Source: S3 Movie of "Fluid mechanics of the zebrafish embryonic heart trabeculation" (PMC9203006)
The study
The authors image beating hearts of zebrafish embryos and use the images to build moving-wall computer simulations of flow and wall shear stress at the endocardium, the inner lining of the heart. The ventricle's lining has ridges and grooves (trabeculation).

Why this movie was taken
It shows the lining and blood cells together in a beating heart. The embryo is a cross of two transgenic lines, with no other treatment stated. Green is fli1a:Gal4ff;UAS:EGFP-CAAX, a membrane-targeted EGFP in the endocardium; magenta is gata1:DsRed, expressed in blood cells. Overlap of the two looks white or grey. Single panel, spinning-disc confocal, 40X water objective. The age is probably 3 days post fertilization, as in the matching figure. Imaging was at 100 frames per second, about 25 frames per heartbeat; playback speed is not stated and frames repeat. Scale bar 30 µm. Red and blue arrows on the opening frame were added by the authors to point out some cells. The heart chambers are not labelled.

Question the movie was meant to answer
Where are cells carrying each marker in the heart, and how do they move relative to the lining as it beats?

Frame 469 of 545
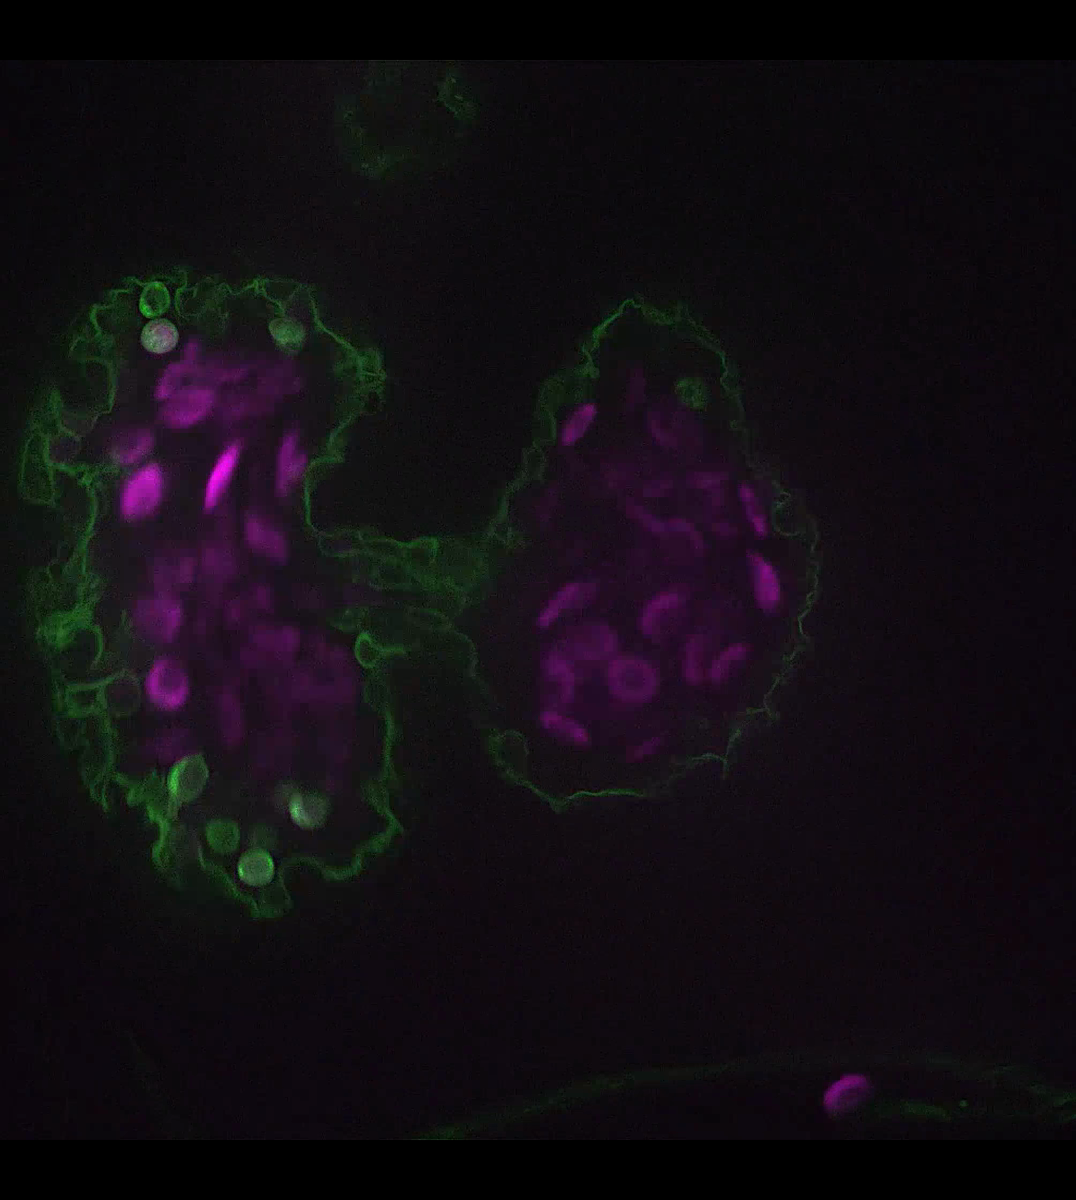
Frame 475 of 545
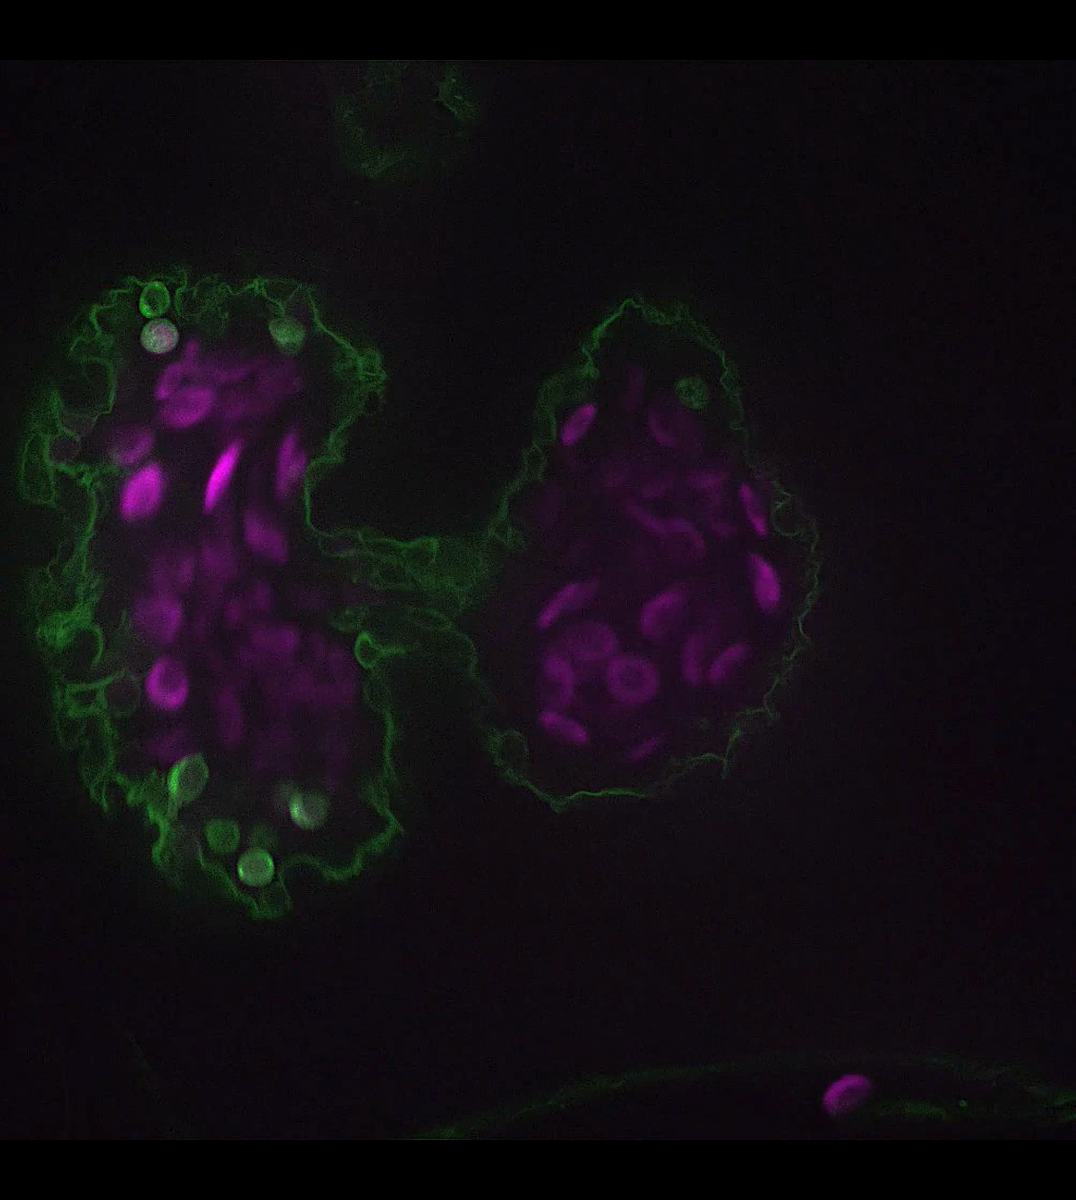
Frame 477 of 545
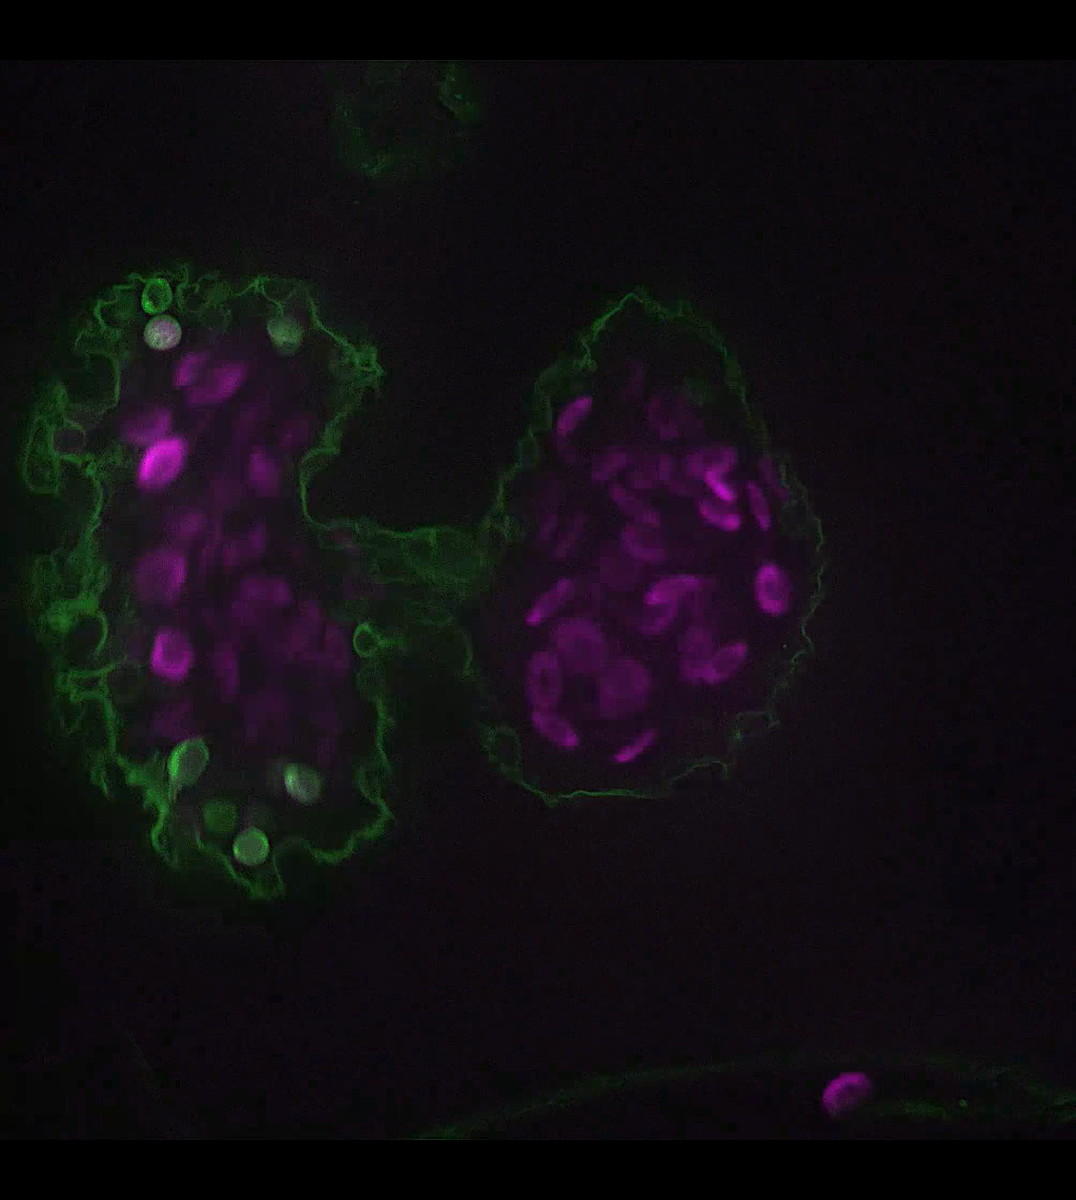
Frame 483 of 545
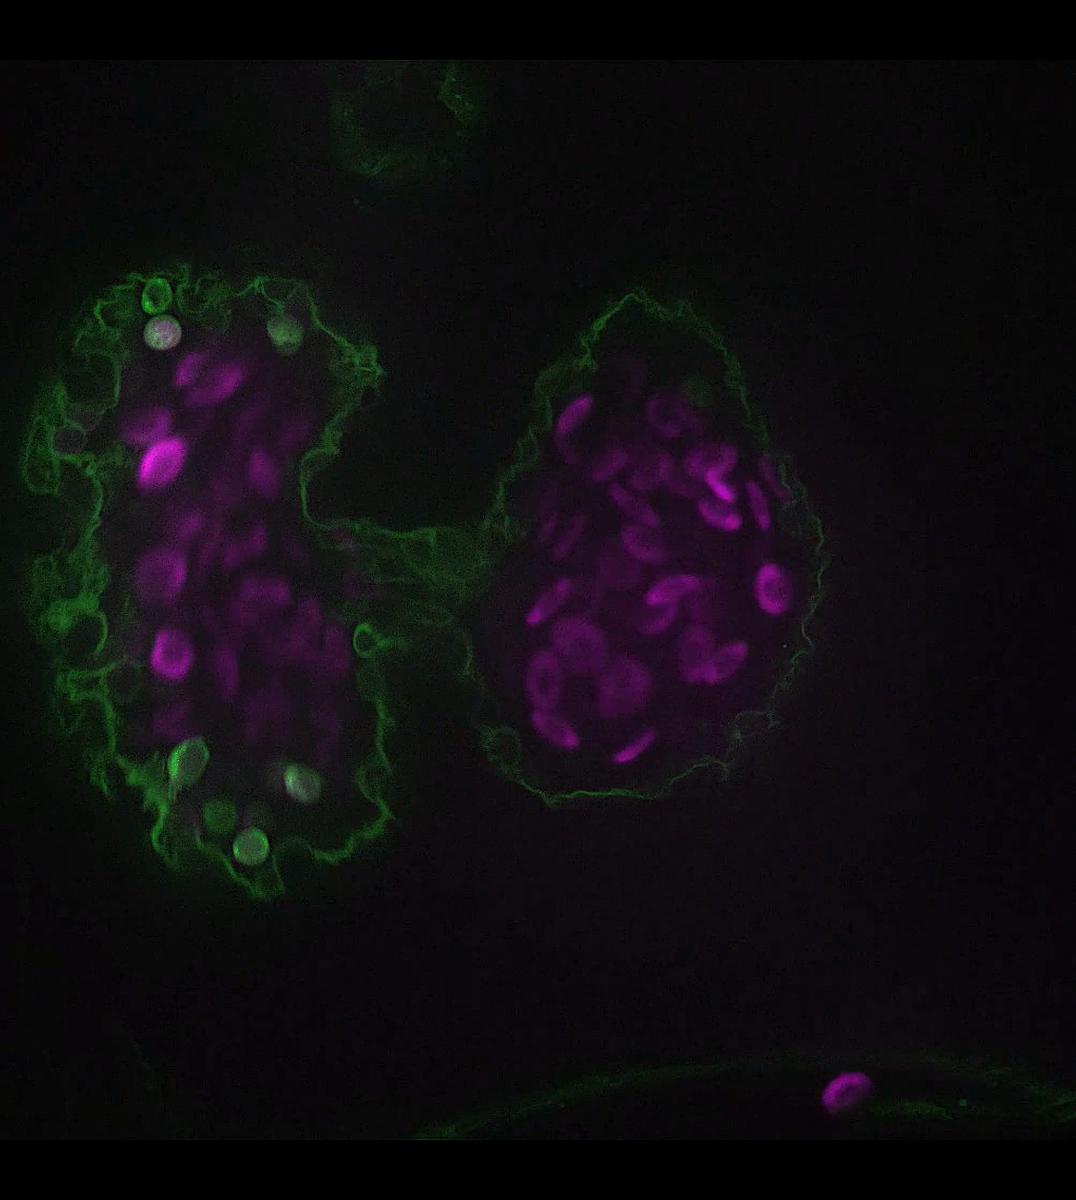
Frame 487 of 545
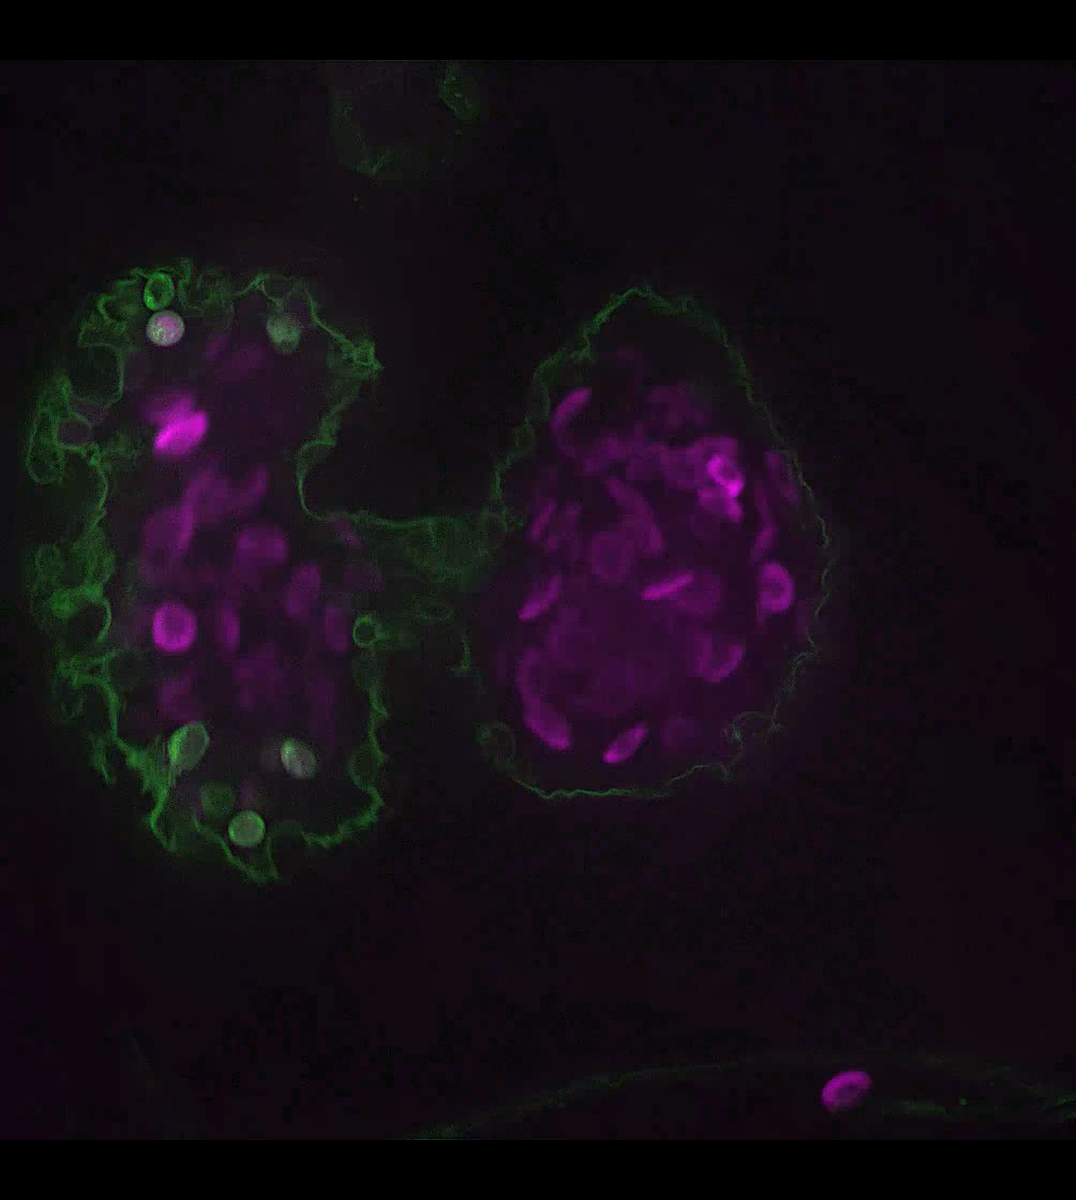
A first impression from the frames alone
An EGFP-rich retained cell tapers into the lining, a candidate tether or an endocardial cell rounding up. Seen: the cell has a rounded body facing the lumen and a narrow EGFP-positive base continuous in this plane with the lining. It rises as far as the wall between 477 and 495, and has the same place and shape at the matching phase in frame 1. Inference: the base is an adhesive stalk, or the cell is emerging from the endocardium as in endothelial-to-haematopoietic transition. The other rounded cells lack a visible stalk, so they could represent later or different states. An adjacent endocardial fold could mimic the taper.

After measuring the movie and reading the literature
Cell in heart groove appears joined to lining
One cell lodged in a groove of a zebrafish embryo's heart seems to taper into the heart lining, but at another point of the beat the taper looks like a fold of lining that the cell sits against, and the authors had already marked this cell and proposed that such cells are turning into blood.

The tests that would decide this question - separate labels for cell and lining, a phase-locked z-stack, lineage marking and hours of time-lapse - cannot be run here. What follows concerns one cell in one embryo.

Several EGFP-positive cells sit in the grooves of this ventricle and are not washed away. The first reader picked one whose base runs into the lining. That description holds. In all three taper-phase profiles, EGFP stays at 68 or more from cell to wall, against a lumen near 21; two neighbouring cells dip to 12-16 and, less clearly, 30. The form recurs one beat later, with template matches of 0.97-0.98. The interval itself contains only about five separate images. The contrast with other cells is less clean than stated: of seven arrowed cells, one more (upper right) also seems touched by a wall strand.

The rise with the wall does not support a stalk, because an unstalked round cell rises as much (39 against 33 px). The most informative frames come just before the interval. In about five sampled images from 408 to 441 the cell has a nearly closed oval outline, and beside its base lies a V-shaped fold of lining whose right limb reaches the cell. I infer that the cell sits on the lip of this fold, probably adherent, and that the fold's side wall makes the taper (about 55%). Against this, no clean gap appears in the V phase either, so the limb could be the cell's own membrane. I checked whether fine stripes mark the stalk as an artefact; a round control cell and other wall show them too, so they argue neither way.

Emergence from the endocardium stays possible (about 22%). The cell is redder relative to green than the wall (0.51 against 0.18, one frame; computed), agreeing with the authors' red arrow. But EGFP-CAAX marks both membranes, and a quarter of a second of heart time shows no transition.

The source paper largely contains this. Fig 5B shows the same cell with its taper; the text argues for attachment, says connections were mostly not observed, and proposes endocardial haematopoietic cells at various stages. The supplement says visibly connected cells were modelled as wall. Fig 1 does not resolve the base. PMC11366026 later reported attached haematopoietic cells and endocardium-derived cells budding off at this stage, with lineage evidence. What remains is one anatomical detail, most likely a fold.

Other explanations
(1) Endocardial cell rounding up / endothelial-to-haematopoietic transition, about 22%. FOR: EGFP-rich and in-plane continuous; background-subtracted red/green 0.51 in the cell against 0.18 in wall and 0.08 in the blue-arrow cell, like 0.44 in a round red-arrow cell (from means; one frame, compressed, out-of-focus blood haze possible); such emergence at 72-74 hpf is published. AGAINST: no change of state is seen in about 0.25 s of heart time; outline nearly closed in 428-441. (2) The cell's own thin adhesive stalk, about 14%. FOR: continuous band 466-500. AGAINST: in 408-441 the band appears to belong to the V fold. (3) Mere overlap in the optical section with no attachment, about 9%. FOR: single plane, cell defocuses at 312-335 and 519-545. AGAINST: cell and wall stay together and return to position; but an unstalked cell does too, so this is weak. Whole-shape motion blur is unlikely: the round control stays about 34-41 px tall by 35-38 px wide in 476-493 at thresholds of 50 or more, while moving 17-21 px per image.

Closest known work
PMC11366026 (opened): rounded haematopoietic cells, many gata1:DsRed+, stably attached to ventricular endocardium from about 74 hpf; photoconverted fli-Kaede endocardial cells 'budding off' at 74 hpf; contact area measured; Integrin a4/Vcam1 needed for maintenance. Same: stage, chamber, cell class, attachment, budding. Differs: it has lineage and time-course evidence, which this movie lacks; passages read do not describe a V-fold seat. PMC9203006 (source, opened): same cell, same hypothesis. Left as new: only the shape of the base in one cell across the beat. Listed but not opened: PMC6105311 (aortic EHT mechanics), PMC8916774 (endocardial protrusions towards cardiomyocytes), PMC5400512 (haemogenic endocardium in bird and mouse).

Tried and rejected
Wall-synchronous rise as evidence for a stalk: rejected, an unstalked cell rises as much. Striping as evidence that the stalk is an artefact: tested against controls and withdrawn, it is present elsewhere. Whole-shape motion blur: unlikely, control stays round. Target area/axis segmentation: discarded, mask merges with wall. Low-score template matches (319-330, 527; control and lower wall at 436-450) not used. S1 as replication: too coarse.

